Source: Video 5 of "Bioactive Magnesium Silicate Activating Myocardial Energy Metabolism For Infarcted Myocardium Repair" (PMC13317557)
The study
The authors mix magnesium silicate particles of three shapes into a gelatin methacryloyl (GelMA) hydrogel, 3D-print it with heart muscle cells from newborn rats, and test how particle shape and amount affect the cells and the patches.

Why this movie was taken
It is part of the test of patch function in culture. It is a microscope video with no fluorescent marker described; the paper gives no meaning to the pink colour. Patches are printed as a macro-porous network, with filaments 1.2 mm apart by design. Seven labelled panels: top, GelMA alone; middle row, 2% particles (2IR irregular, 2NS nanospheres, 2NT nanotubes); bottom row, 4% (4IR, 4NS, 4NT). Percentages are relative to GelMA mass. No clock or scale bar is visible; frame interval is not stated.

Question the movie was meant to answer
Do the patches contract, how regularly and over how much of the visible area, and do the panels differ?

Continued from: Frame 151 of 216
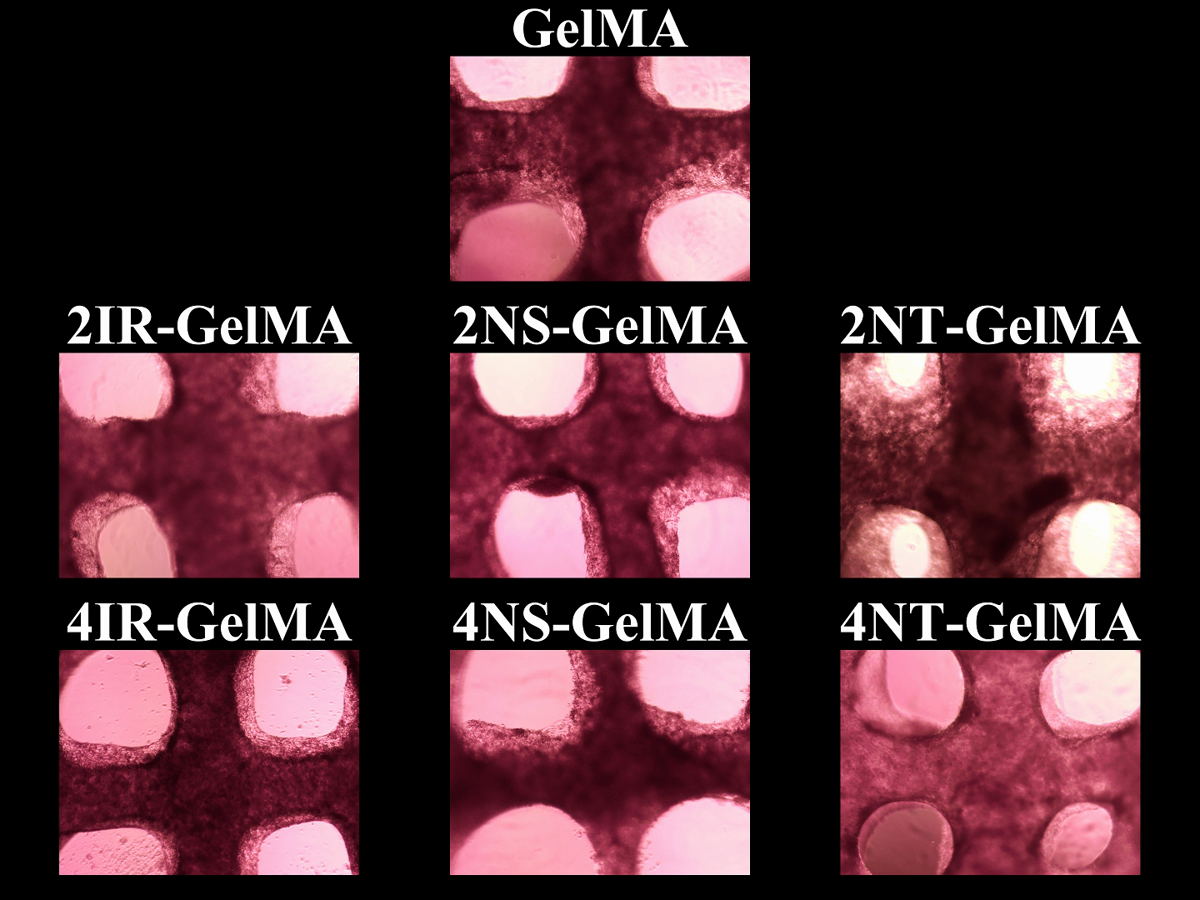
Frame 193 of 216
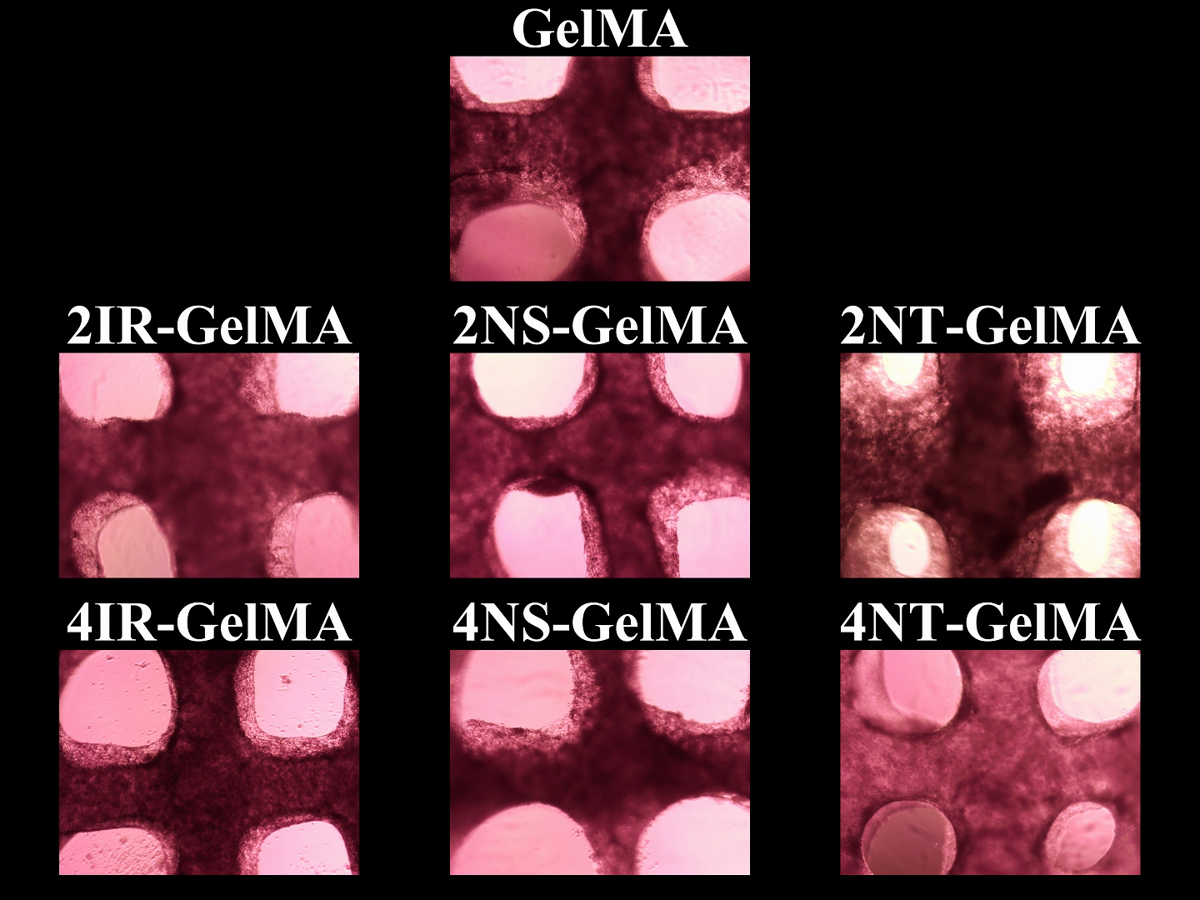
The cardiomyocytes are still deforming elastic lattices that have not remodelled, since pore sizes, filament widths and granular rims look unchanged in all seven patches. In 2NS the lower pores again jump left, then return. The pause between is longer than before only because one image is repeated for about seven frames, so neither the sudden jump nor the held phase measures how fast the cells shorten or relax.

The 4NT patch continues to beat, its upper-left pore now farther left and its lower-left pore farther right than at frame 151. Such opposed positions can arise when the camera records the lower rows earlier in the beat, so they do not prove shear; the repeated return of the whole lattice is the stronger evidence that its cells pull.

The GelMA pores sit about 1% of the pore spacing lower, at the peak of another brief pull, and the upper 2NT pores sit left and up. 2IR contracts as well: its pores rose more than 1% a few frames ago and have come back. 4IR shows several repeated images in this stretch, so its weak beat cannot be followed closely.

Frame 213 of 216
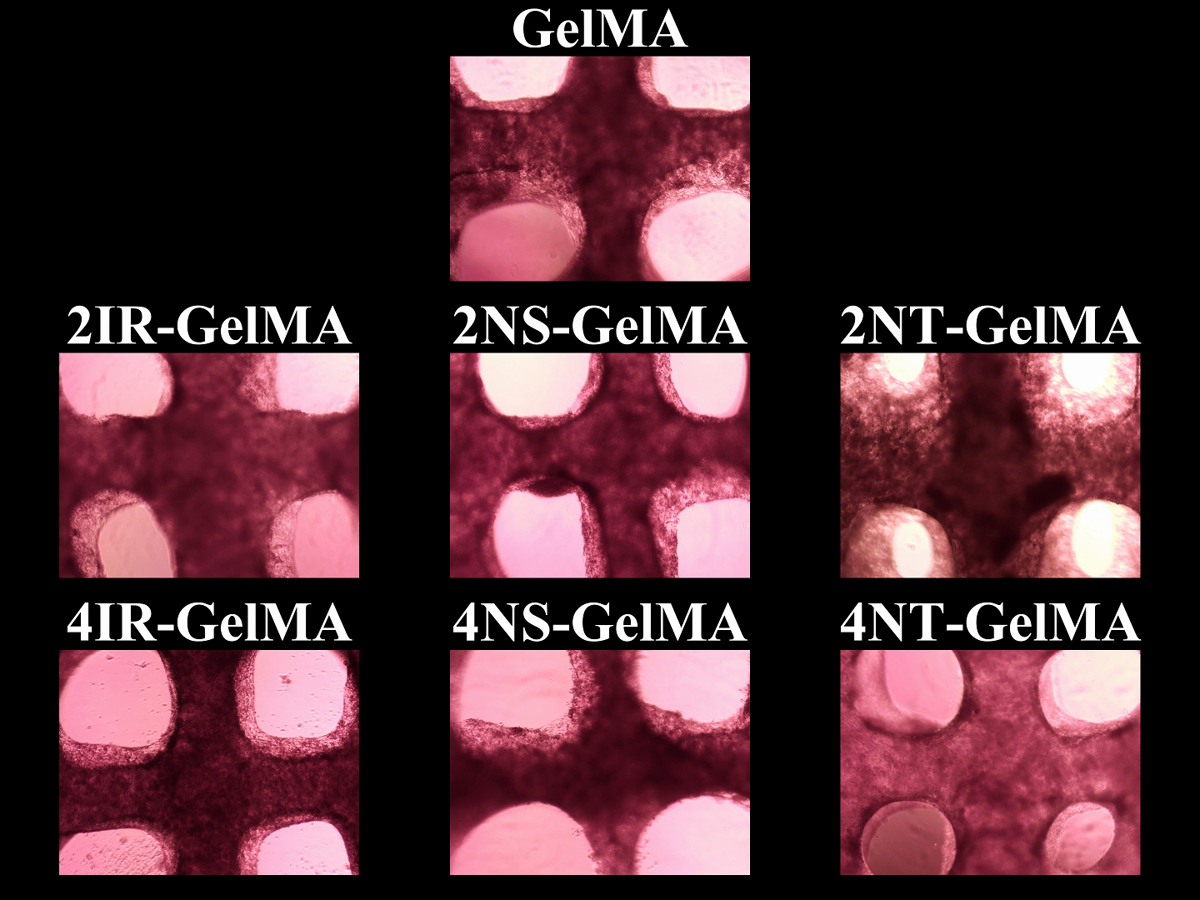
The cardiomyocytes are still moving all seven lattices, with no visible fatigue or remodelling as the movie ends. In 2NS the upper pores move right as the lower ones move left, both then return, and the upper pores finally swing right again while the lower ones stay near home. This is more than one beat, seen through images that are each held for about seven frames. My ten-frame cycle still fits: the apparently uneven spacing here comes from those repeated images, and the movement stays in step with the earlier beats, so there is no sign that the pacemaking has become irregular.

The 4NS pores keep swinging by about 2% of the distance between pores, and the lower 4NT pores make a large leftward excursion and return. GelMA ends close to rest after another brief downward pull. The 2IR pores finish in a fresh upward pull of more than 1%, and 4IR still shifts by about 0.3%. These differences in size describe single patches, not a proven particle effect.

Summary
Newborn rat cardiomyocytes pull on elastic GelMA lattices, and the gel springs back when they relax. In beating heart cells generally, calcium release starts myosin-driven shortening and calcium reuptake ends it (PMC5497788). This movie records neither calcium nor voltage, so the mechanism is inferred; the companion day-7 calcium movie shows repeated transients in all seven groups.

Motion begins by frame 4, and by frame 11 the nanosphere and nanotube patches are back near their starting positions. All seven patches then repeat a pull and return to the end. The swing is about 3% of the distance between pores in 2NS and 4NT, 2% in 4NS and 2NT, 1% in 2IR and GelMA, and 0.3% in 4IR. The upper and lower pores seem to move in opposite directions or in sequence mainly because the camera records the lower rows first: the same lag appears in all seven patches and in most patches of two other contraction movies. Smaller differences between the two sides of a patch, at the same height and the same rate, are better evidence of true deformation. I see no lasting compaction or tearing.

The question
Largely answered. All seven patches very probably contract, 4IR so weakly that it is easily missed. Beating is regular: 2NS makes about 21 beats, 2NT, 4NS and 4NT about 20, 2IR and 4IR about 16, and GelMA about 14, and none of the patches with clean images drifts noticeably out of step. The uneven 2NS spacing after about frame 170 comes from repeated images (172, 189, 199, 206, 213), not from the cells. The whole visible area moves in each patch, but towing through the gel prevents me from measuring how much contracts actively. The panels differ in size and rate of movement. One field each, with no frame interval or replicates and no assurance that the clips share a playback speed, cannot establish a particle effect.

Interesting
1. The nanosphere and nanotube patches beat about every 10-11 movie frames, GelMA and the irregular-particle patches about every 13-15. Particle shape may affect pacemaking or coupling, but temperature, cell number or clip speed could do the same. Timestamped recordings of replicate patches, unpaced and then paced, would test this.

2. GelMA, 2IR and 4IR pull briefly and rest for about 70% of each cycle, whereas 2NS, 2NT and 4NS spend roughly half the cycle displaced. The longer displacement may simply follow from the shorter cycle, or relaxation may be slower. This is a guess. Pacing all groups at one rate would separate the two.

3. The day-7 calcium movie shows regular transients in 2NS, 2NT and 4NT but irregular ones in GelMA, 2IR, 4IR and 4NS, although all of these move regularly here. They may be different patches, or some cells may flash out of step without moving the lattice. Recording calcium and displacement in the same field would decide, and would show whether 4IR is weak because few cells contract or because its gel is stiff.

